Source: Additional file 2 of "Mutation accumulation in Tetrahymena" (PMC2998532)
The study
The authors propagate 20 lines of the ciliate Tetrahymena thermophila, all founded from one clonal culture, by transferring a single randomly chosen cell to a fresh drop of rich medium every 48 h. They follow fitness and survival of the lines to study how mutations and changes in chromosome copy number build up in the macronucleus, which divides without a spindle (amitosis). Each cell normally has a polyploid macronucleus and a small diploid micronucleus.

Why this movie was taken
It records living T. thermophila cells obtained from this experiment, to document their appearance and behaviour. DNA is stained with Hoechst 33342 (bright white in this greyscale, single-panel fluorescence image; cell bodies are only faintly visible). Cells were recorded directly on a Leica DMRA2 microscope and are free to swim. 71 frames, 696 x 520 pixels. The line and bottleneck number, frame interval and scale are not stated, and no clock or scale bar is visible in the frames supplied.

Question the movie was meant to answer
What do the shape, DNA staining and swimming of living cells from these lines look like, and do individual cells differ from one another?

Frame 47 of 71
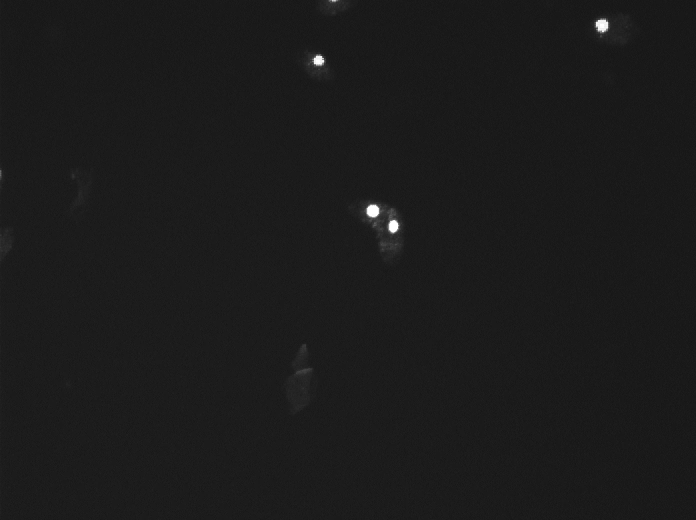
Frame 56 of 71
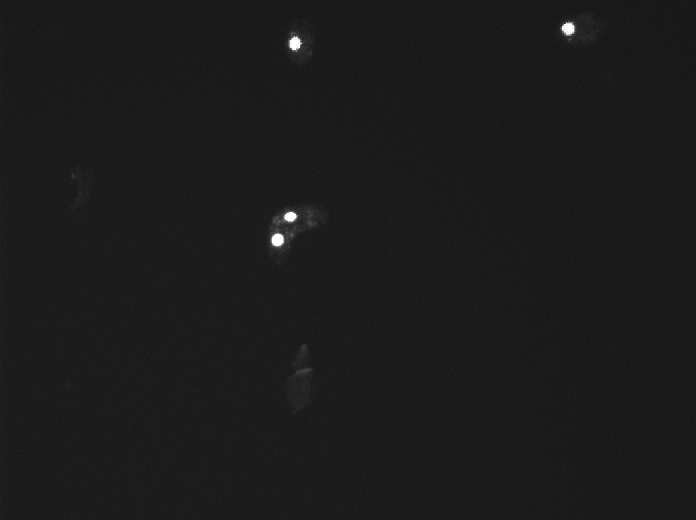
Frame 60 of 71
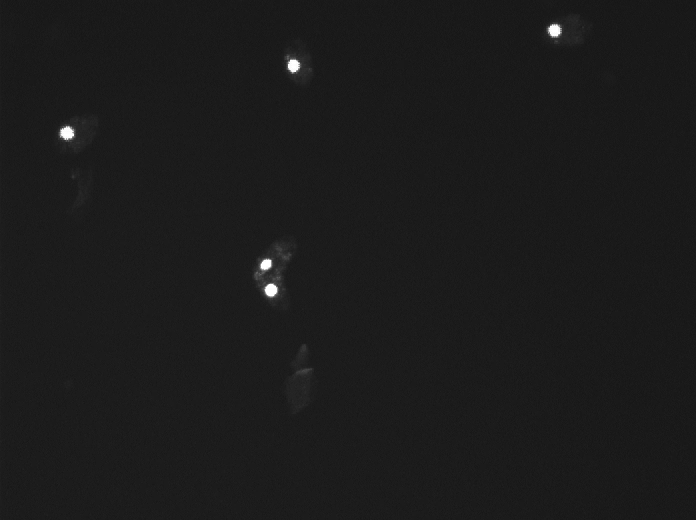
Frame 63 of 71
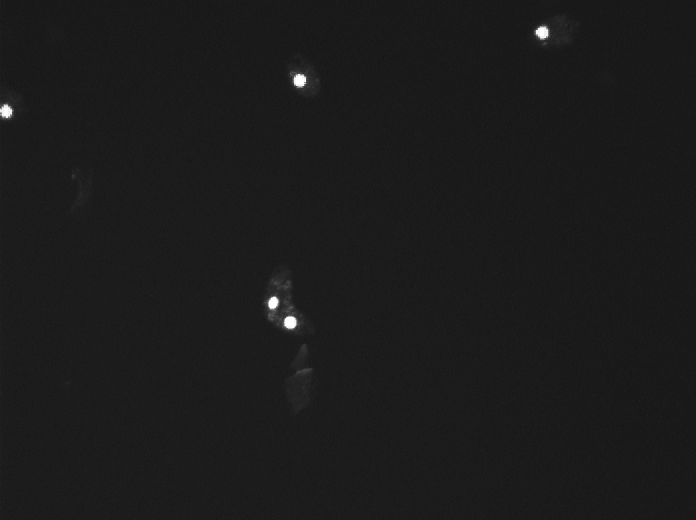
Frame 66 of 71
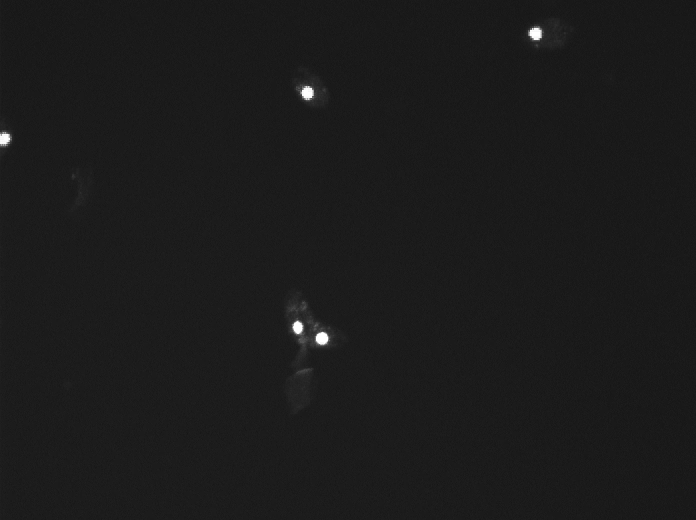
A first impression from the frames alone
An unbent one-nucleus cell traces an arc as tight as the crescent's, in the same sense. Seen: after skirting the top edge, this oval cell swings from a leftward to a downward to a right-downward course, about 130° in total, at about half the crescent's speed. A circle through its positions at frames 49, 59 and 71 has a radius similar to, or slightly smaller than, the crescent's. The notes called this path nearly straight because they judged it over short intervals. Inference: neither a bent body nor two macronuclei is needed for tight, persistent circling. Wall contact or intrinsic ciliary asymmetry may explain both cells, and the summary's claim that the crescent turns most tightly is weakened.

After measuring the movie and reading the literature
A normal-looking cell also curves tightly
In the paper's only movie, shown for one misshapen circling Tetrahymena cell, one ordinary oval neighbour swims about a third of a circle just as tight, though only after backing up and without completing a loop, so tight turning alone does not mark out the misshapen cell; why it turns is untested.

What cannot be tested comes first: the movie has no depth, scale or wild-type control, and the paper has no second movie. The cause of the turning is therefore inference; the path is not.

The paper presents this movie as an example of one abnormal cell, a crescent with two nuclei and 'altered circular swimming'. The first reader noticed that a plain oval neighbour also curves tightly. That is correct for this cell. In frames 48-71 its nucleus follows a circle of radius 60 px with residuals under 1 px and a sweep of 127 degrees; the body centre gives 54 px over the unclipped frames. The crescent's radius over windows of equal duration is 53-82 px. Both turn counter-clockwise, the oval cell at half the speed and half the turning rate, without a stop.

The claim must stay narrow. Of four one-nucleus cells tracked for 15 frames or more, one holds such an arc. Another makes shorter arcs of 73-98 px in the opposite sense, broken by turn-backs. Two curve gently, at about 180-200 px. None completes a loop, whereas the crescent turns through about 670 degrees without reversing and is tighter relative to body length. So neither a bent body nor two visible nuclei is needed for a tight arc, but persistent circling without them is not shown.

The focal cell's own history also weighs against a fixed defect. It went nearly straight in frames 1-24, backed up at frames 26-30, re-aimed by about 80 degrees, and only then curved. An after-effect of that avoiding reaction is a serious rival.

Gliding along a surface without rolling remains the best guess, at about even odds. Free-swimming cells of this species roll, and touching a wall stalls cilia in related ciliates. The nucleus keeps its side in forward travel in four of six cells measured. But two fast cells change side, and two cells, the focal one included, go nearly straight with the nucleus held on one side. Not rolling is thus not enough to explain a tight curve. Contact with the small cell fails, since the curve persists after it leaves.

A mirror relation between nuclear side and turning sense fits four cells, but the same straight stretches count against it, and I give it 10%.

The nearest paper opened, on sliding ciliates, does not treat curvature in the part read; circling by ordinary Tetrahymena in repellents is known. The source paper's passages and Figure 5 do not mention the oval cell's path. The result is a modest caution: in this movie, radius alone does not single out the abnormal cell; uninterrupted turning does.

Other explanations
1. Course change following an avoiding reaction: 20% (raised). For: body heading jumps by about 146 deg between frames 26 and 27, the cell backs up, then moves off re-aimed by about 80 deg and starts to curve. Against: smooth turning lasts some 40 frames more.
2. Asymmetry of cortex or cilia from mutation accumulation in oval cells too: 15%. For: all cells come from the experiment, no control. Against: the focal cell first went nearly straight.
3. Steering by contact with the small cell: 5%. For: 34 px apart at frame 52. Against: after it leaves, frames 53-71 still sweep 96-98 deg at radius 54-59 px.
4. Flow or vortex: under 5%. Against: background marks stay put (supplied sheets); body axis follows the path within 0-17 deg; the small cell turns the other way.
5. Tracking artefact: under 2%. Against: body-centroid fit agrees.

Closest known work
Nearest: PMC6284593 (opened; first 12,000 characters): Paramecium, and by citation T. pyriformis, slide slowly along glass because touching cilia stall. Same: slow surface travel as a candidate cause. Different: no path curvature or turning sense in the part read; other species. What is left as new: a measured arc, in one unbent T. thermophila cell, as tight as that of the paper's 'circling' cell.
PMC8531007 (opened by keyword): T. thermophila rolls on a right-handed helix; some cells swim straight or randomly after hitting the cover glass. No arcs in the passages read.
PMC3794946 (opened by keyword): T. thermophila trapped and slowed at the water-air surface. Speed, not curvature.
PMC3657412 (opened by keyword): repellents make T. thermophila 'swim in small circles'. Same: circling by ordinary cells is known. Different: chemical stimulus, no radius in the passages read.
PMC4438609 (abstract only): E. coli circles near surfaces.
The original sliding paper (Ohmura et al., PNAS) was not found.

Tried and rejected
The claim that cells in this movie in general do not roll: rejected after testing two further cells, both of which change nuclear side. Extending the arc back to frame 33: about 183 deg of heading change, but a poor circle (residual 2-3.4 px) and a looser start (97 px). Whole 24-frame fits to the small and top-right cells: turn-backs make the radius meaningless, so smooth stretches were used. Width as a roll test in the bright oval cell: its 10% variation comes mainly from frames 2-3, falling slowly afterwards, so it is not informative. The cell at top left in frames 1-6 gave two usable steps only. No scale or depth, so no physical units or height test. Supplementary PDFs had no text and were viewed as images.

